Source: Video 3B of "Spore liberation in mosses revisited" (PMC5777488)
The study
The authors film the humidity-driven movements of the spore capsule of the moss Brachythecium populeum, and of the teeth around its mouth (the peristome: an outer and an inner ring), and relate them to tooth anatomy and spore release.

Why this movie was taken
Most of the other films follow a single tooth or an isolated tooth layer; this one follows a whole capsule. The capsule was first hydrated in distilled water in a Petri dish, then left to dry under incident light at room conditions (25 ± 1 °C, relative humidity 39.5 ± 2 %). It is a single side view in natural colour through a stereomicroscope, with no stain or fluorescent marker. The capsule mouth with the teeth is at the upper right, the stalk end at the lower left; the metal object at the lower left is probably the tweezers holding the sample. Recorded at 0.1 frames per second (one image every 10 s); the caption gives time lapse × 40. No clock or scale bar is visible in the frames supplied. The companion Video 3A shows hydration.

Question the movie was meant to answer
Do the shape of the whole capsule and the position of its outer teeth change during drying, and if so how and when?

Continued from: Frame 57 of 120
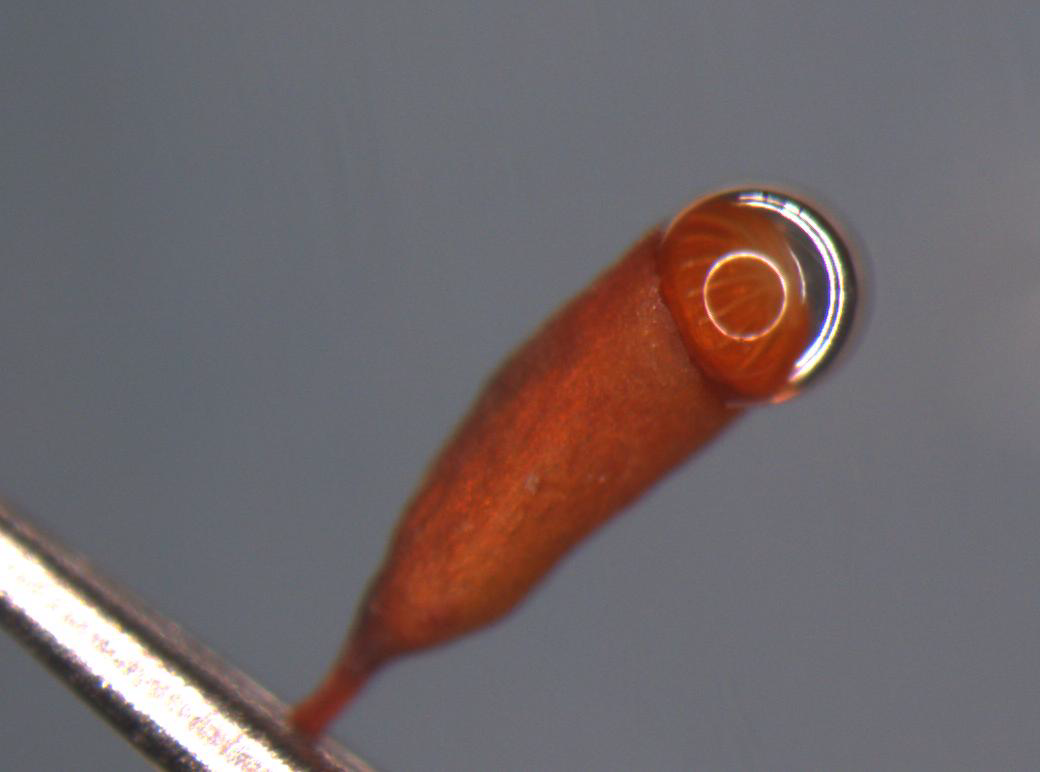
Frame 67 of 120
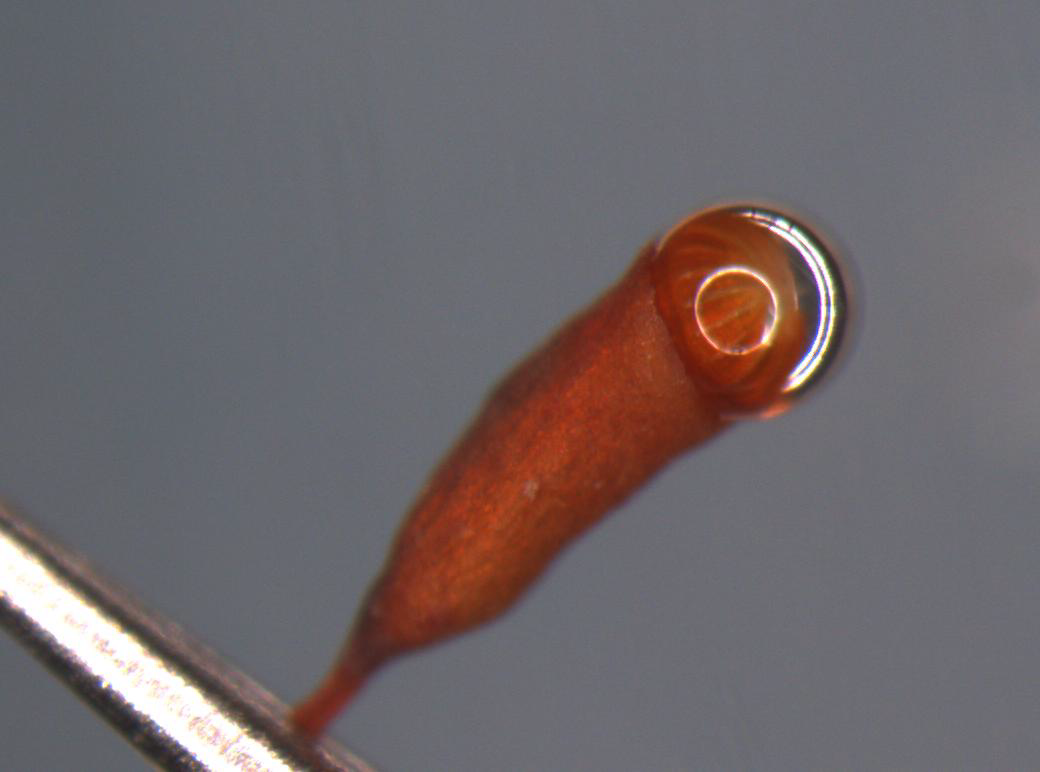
The urn wall is now collapsing inward most strongly just behind the mouth. Both flanks there turn gradually hollow, forming a shallow waist below a rim that narrows only slightly, while the shoulder at mid-urn and the broad base persist. This supports the idea that the rim cells, perhaps braced by the tooth bases, are stiffer than the thinner wall behind them. The rim also draws a little closer to the neck, mainly through further shortening of the urn; the neck and stalk hardly move.

The bead rides back with the rim but no longer enlarges. Evaporation has probably caught up with the liquid being squeezed out, as less remains inside or the wall's contraction slows.

Midway through, a small bright wedge appears near the converging tooth tips and persists. It could be gas reaching the mouth or a slight shift of a tooth, but a changed reflection is also possible. The outer teeth otherwise remain immersed and closed, still without visible opening.

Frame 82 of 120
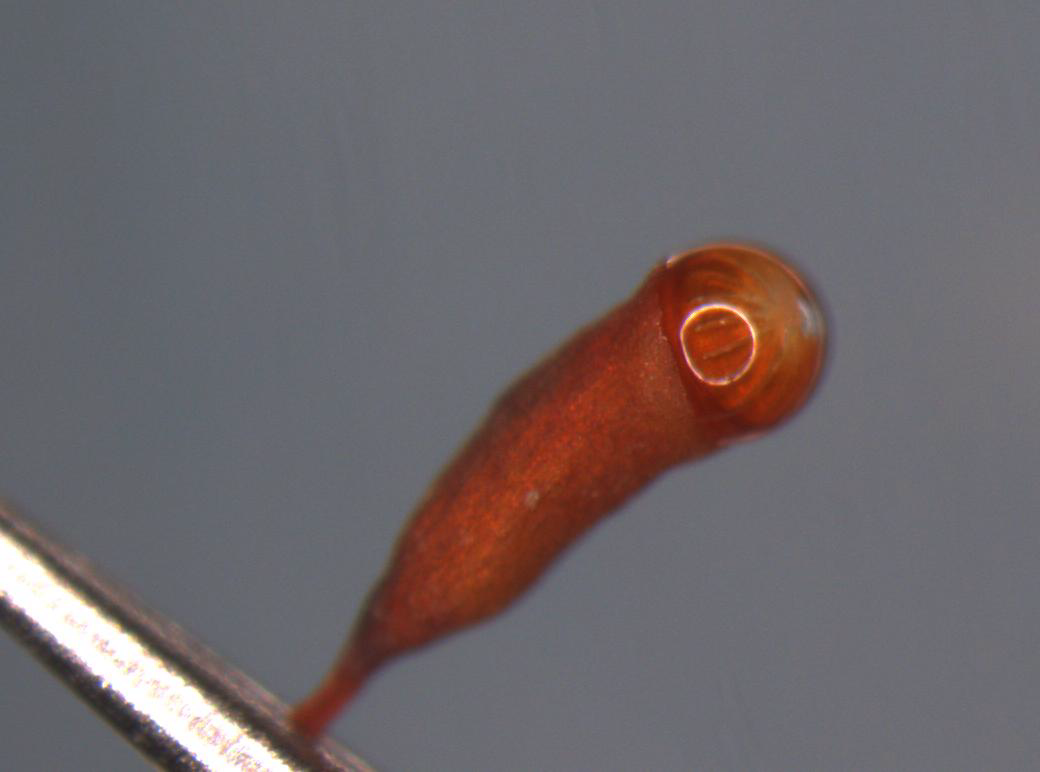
The balance at the mouth has tipped: the bead now loses water faster than the urn supplies it. The bead shrinks steadily, and its clear cap thins until its surface lies almost on the tooth dome. Evaporation is the likeliest cause. Some liquid could be drawn back inside, but the urn shows no reswelling; its waist behind the mouth instead becomes slightly more hollow, suggesting that the wall is still drying while little liquid remains to be expelled.

The urn also swings slowly back toward its lower flank by between one and two degrees, with the stalk fixed at the metal, so the neck has reversed its bend again. Uneven drying or the lighter bead could contribute.

The outer teeth still curve together toward a closed tip. Their ridges seem to fill the bead, probably because less liquid surrounds them, not because they have opened. The bright patch near the tips drifts outward as the bead shrinks, so it may be partly a reflection or refraction and is weak evidence for gas or tooth movement.

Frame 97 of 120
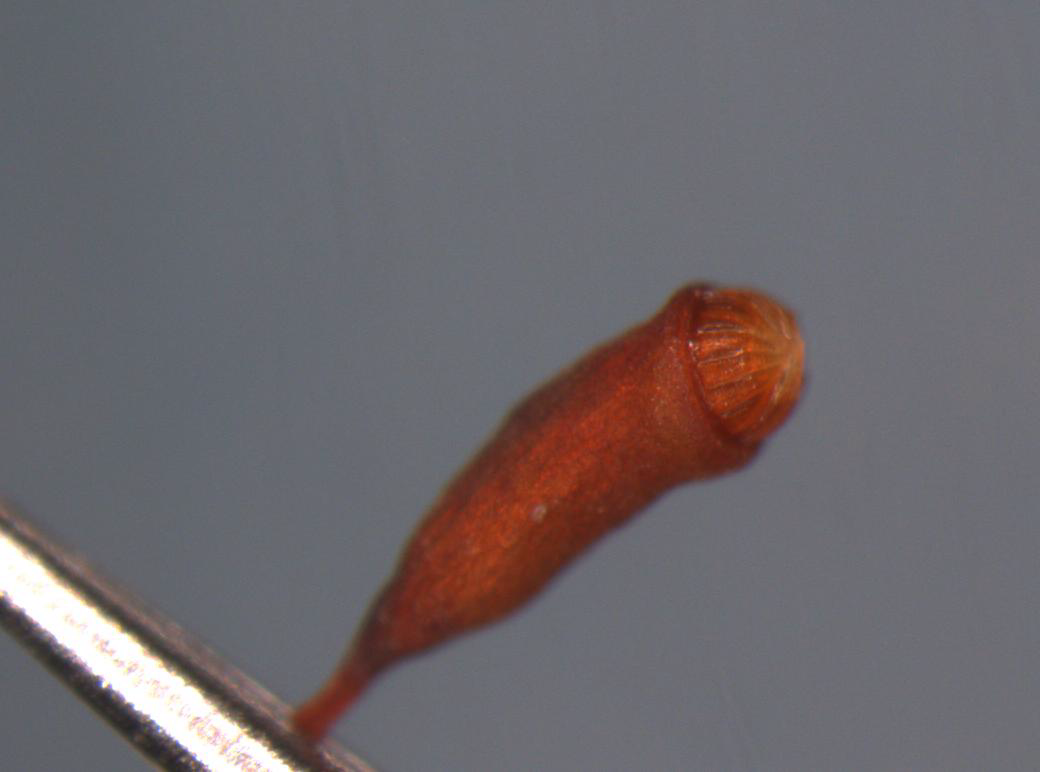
The teeth have emerged from the expelled liquid, still closed, and can now begin to dry. The bead shrinks slowly at first, then its round surface quickly collapses into a faceted film stretched between the rim and the tooth tips. This film breaks over the ridges, leaving short glints in the grooves that dwindle until the teeth look mostly matte. Evaporation probably does most of this, although shrinking menisci may also draw some liquid back between the teeth.

The teeth keep their dome with tips converging, and may be held together partly by capillarity. Their paler tips could be thinner or drying first. The bright patch near them broke up with the film, so it was a surface reflection, correcting my suggestion of gas or tooth movement.

The rim now stands out as a collar around the tooth bases, above the persistent waist. The urn changes little in shape, but the neck carries it nearly three degrees farther toward its lower flank.

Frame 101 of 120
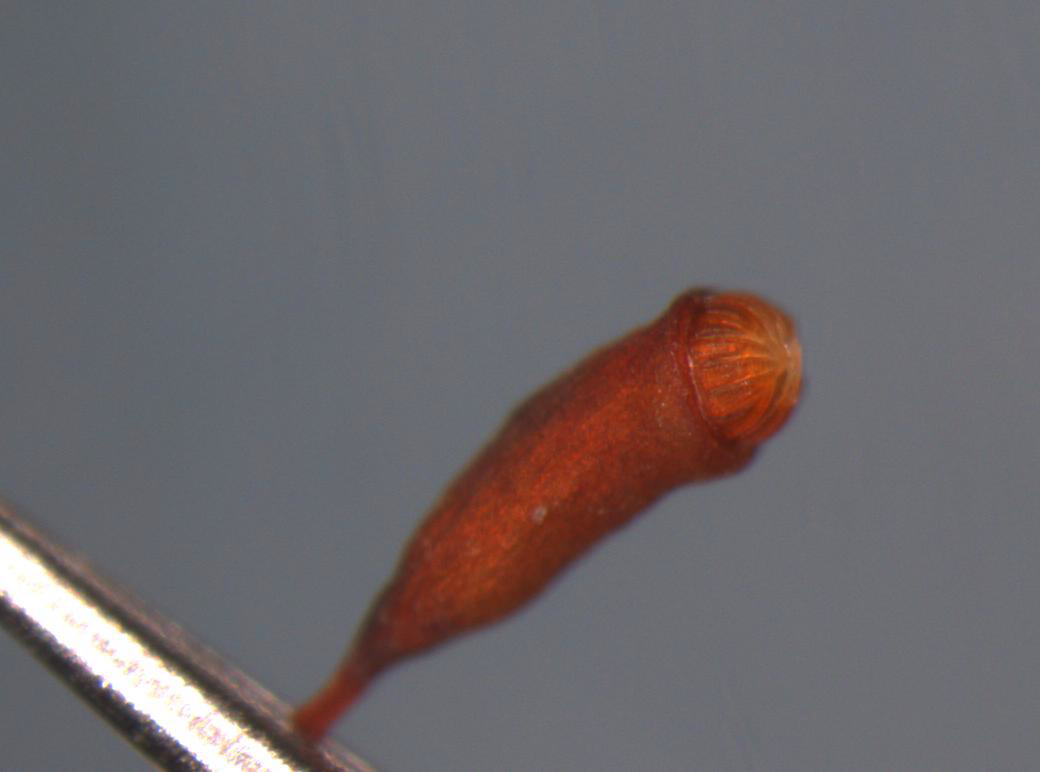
The outer teeth are losing the last water between them, and the dome begins to show its individual teeth without opening. The glints left by the broken film fade from the grooves within the first two steps or so, starting near the rim, and the lines between teeth then become crisper and darker toward the tips. By the end a narrow dark slit stands out between two teeth on the lower side near the tip. It may be a groove emptied of water or neighbouring teeth starting to part; one late appearance cannot decide.

The tips still meet at one pale, slightly puckered point, and the bases stay against the collar. With the film gone, capillarity has less hold, but water inside the tooth walls probably still has to leave before their layers shrink unequally enough to bend them outward.

The urn keeps its waist and shoulder, so its collapse has nearly stalled, while the neck carries it only very slightly farther toward the lower flank.

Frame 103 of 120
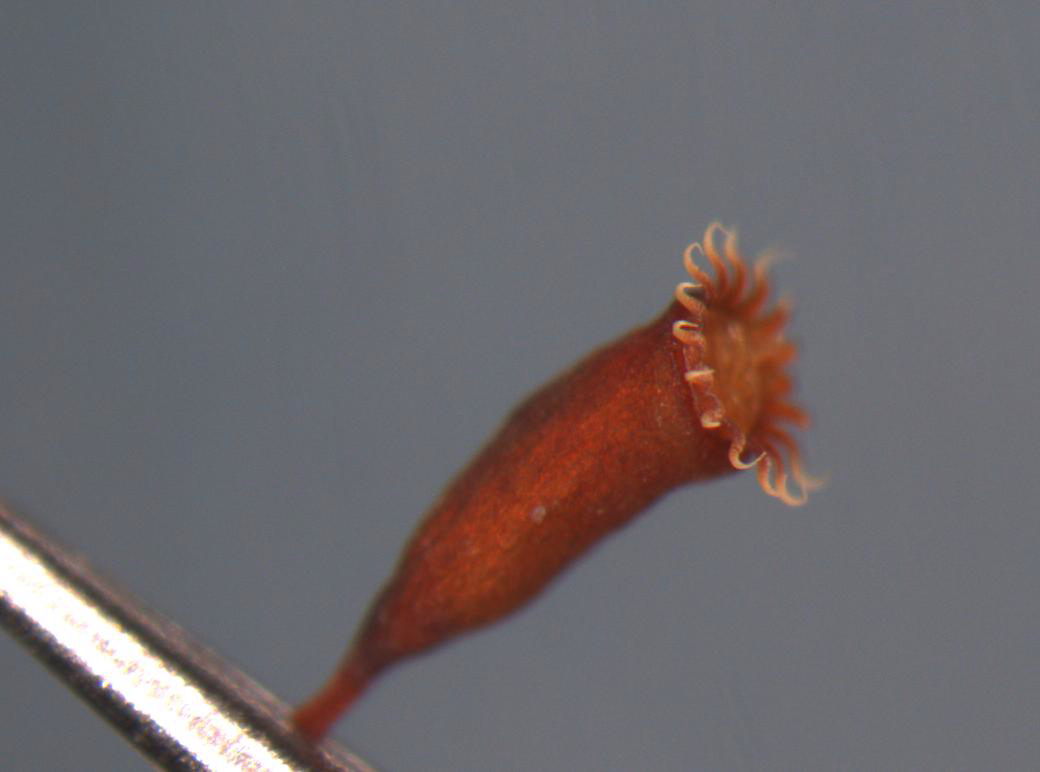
The outer teeth now open the mouth, long after the urn began to shrink. Within one frame step the dome splits: most teeth still point forward, but those on the lower side already arch outward. By the next, the whole ring has folded back over the rim. The lower side leads, so the slit seen there was probably teeth parting, not just an emptied groove.

Drying layers that shrink unequally would bend each tooth this way. The tips hook back forward against the outward bend of the bases, so the balance between layers probably reverses along the tooth. Thin teeth should dry quickly, but so abrupt an opening also suggests that contact or residual capillarity at the tips had restrained bending already building up.

A pale, uneven surface now fills the mouth, probably the inner teeth still covering the spores; no spores visibly leave. The urn keeps its shape and the neck hardly moves, so the opening comes from the teeth themselves.

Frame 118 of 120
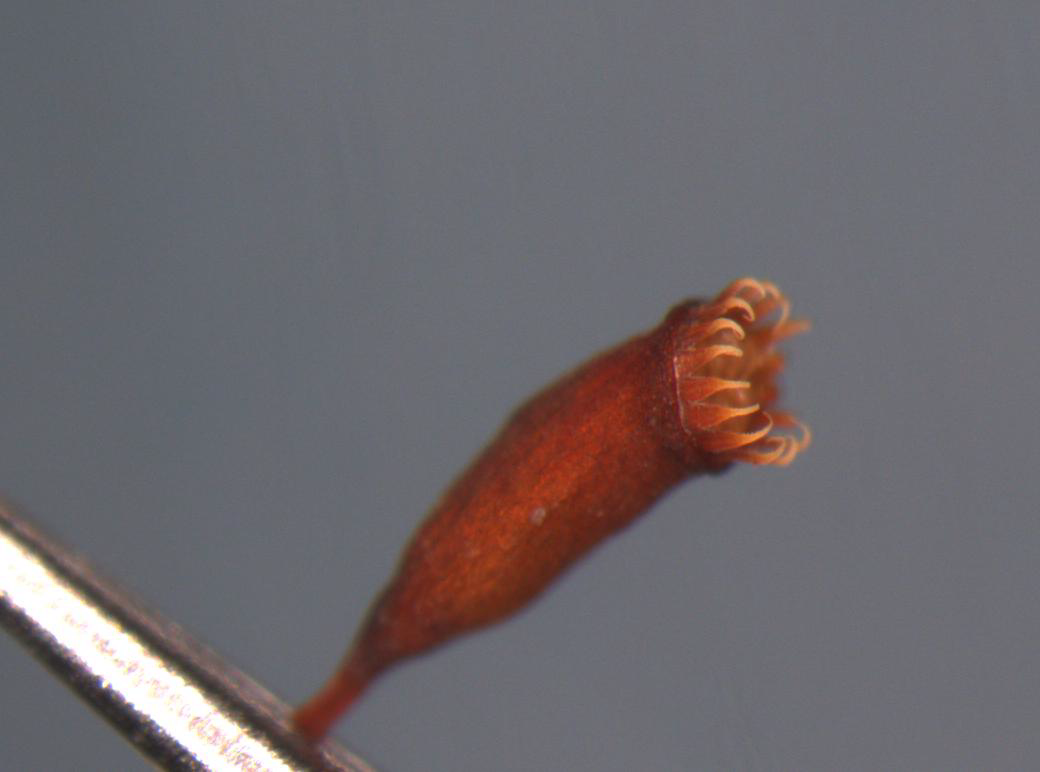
The outer teeth now reverse their bending, so the wide-open mouth was only a transient stage of drying. Within the first few steps they rise from the rim and swing forward again. The movement then slows and the teeth almost settle into a ring of separate, inward-hooked arches, with the mouth partly screened but not resealed as the wet dome. In a related species, *B. velutinum*, the drying teeth are also reported to open briefly and then extend inward (PMC11282784).

Probably the tooth layers dry at different rates: the one that shrinks first throws the tooth outward, and later shrinkage of the opposite layer pulls it back. The tips were already hooked forward while the bases were still folded outward, which suggests that the thinner tip reached the late state first.

The collar of wall just behind the rim now dries as well. It darkens, shortens by about 15% along the urn and draws in, while the mid-urn wall stays almost the same size. It probably stayed wet longest because the bead sat on the rim. This contraction could turn the tooth bases inward, but it starts after the teeth have begun to rise and continues once they have almost settled, so it can be only part of the cause. Renewed wetting is unlikely, as no liquid reappears at the mouth.

The near standstill suggests that the teeth are approaching balance with the room air. No spores visibly leave.

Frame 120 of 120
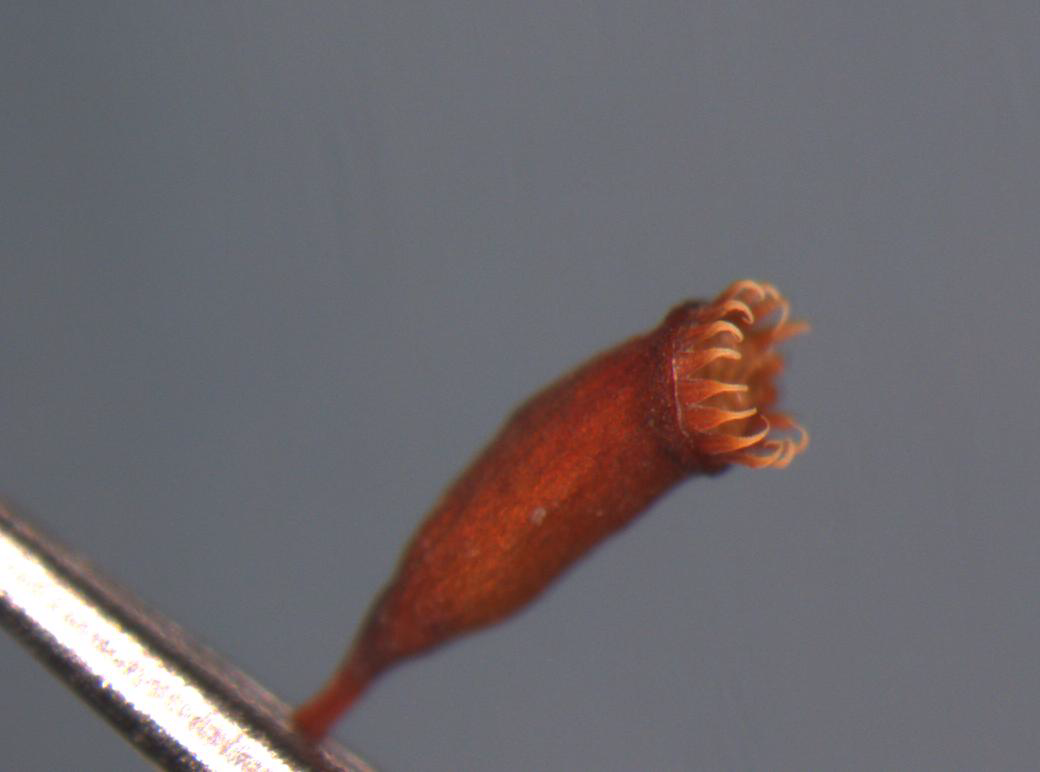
The teeth have almost come to rest, but the collar behind the rim has not. Over these last two steps the outer teeth keep the same inward-hooked arches and gaps, and the mid-urn keeps its shape and tilt. The collar still shortens by about 2%, not clearly slower than before, drawing the tooth ring slightly toward the neck. The teeth and mid-urn wall therefore seem close to balance with the room air, while the late-drying collar is still losing water when the movie ends.

Both parts therefore responded to drying, in sequence. The urn narrowed and shortened first, while liquid, probably its own, kept the teeth wet and closed. The teeth flung outward only after that liquid had gone, then partly returned as the collar contracted, so the dry end state is not the widest opening. The gaps between the hooked teeth could let spores pass a few at a time, but none visibly leaves, so release itself remains untested here.

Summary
The capsule moves as its cell walls lose water; the dead teeth need neither metabolism nor turgor. Times assume one frame per 10 s. Over the first 5 min (frames 1–32) the outline of the wet capsule slims by about a sixth, but the wall pattern hardly closes up, so this is probably mostly the water film thinning. The film leaves the urn by about 7 min (frame 40). A bead wells up over the closed teeth from frame 45, while the wall itself contracts and the urn narrows and shortens. Shrinking walls probably squeeze liquid out of the mouth. The urn forms a waist behind a stiffer rim by about 11 min (frame 67), then changes ever more slowly. The bead evaporates, and the teeth emerge, still closed, at about 16 min (frame 97). At about 17 min (frames 102–103) they fold back over the rim within two steps, then rise again into inward-hooked arches that are nearly still by 20 min (frame 120). Meanwhile the collar behind the rim, the last part of the urn to dry, darkens and shortens by about 15%. Unequal shrinkage of the tooth walls, known from other mosses (PMC6303758), probably drives both tooth movements.

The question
Yes, both change, and in sequence. The urn narrows, shortens and becomes waisted, most reliably between frames 43 and 82, after the outer film had gone; its surface closes up by about a quarter across and a tenth along. The outer teeth stay closed through frame 101, open abruptly at frames 102–103, then partly return by frame 118. The urn hardly changes during opening, so the teeth open by themselves; during their return the collar contracts and may help. The movie answers whether and in what order clearly, but how only partly: layers within a tooth and water content are not visible. It is one capsule in one side view, the bead probably delayed its teeth, early slimming is confounded by the film, and the collar is still shrinking at the end. Spore release is not seen.

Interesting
1. A bead forms at the mouth as the urn shrinks (frames 45–60). The urn may wring out soaked-in water, keeping the teeth closed until it is empty. Moderately sure: the bead grows while the volume of urn and bead together falls only slightly, but residual surface water gathering at the mouth is an alternative. Test: soak in a tracer dye, rinse and blot the outside, then see whether the bead is dyed. Capsules wetted only outside should form none.

2. The teeth overshoot, folding fully outward before settling hooked inward (frames 103–118). The study's films of a single tooth (2A, then 2B) show what looks like the same fold and return as water recedes, and *B. velutinum* teeth are reported to open briefly on drying (PMC11282784), so the bead is probably not needed. The opposing layers, or base and tip, may dry at different rates; the late contraction of the collar could add to the return. The reversal is clear; its cause is a guess. Test: dry teeth cut free of the collar, and layers separated from them, slowly and fast.

3. The neck tilts the mouth toward the lower flank by about 6 degrees (frames 32–43), back by almost 3 degrees in one step (frame 52), then down again by nearly 6 degrees (frames 57–101). Its sides may dry unequally, aiming the mouth, though the abrupt return looks more like a sudden release. Low confidence; bead weight or grip could contribute. Test: rotate the capsule, dry it under uniform light and remove the bead.

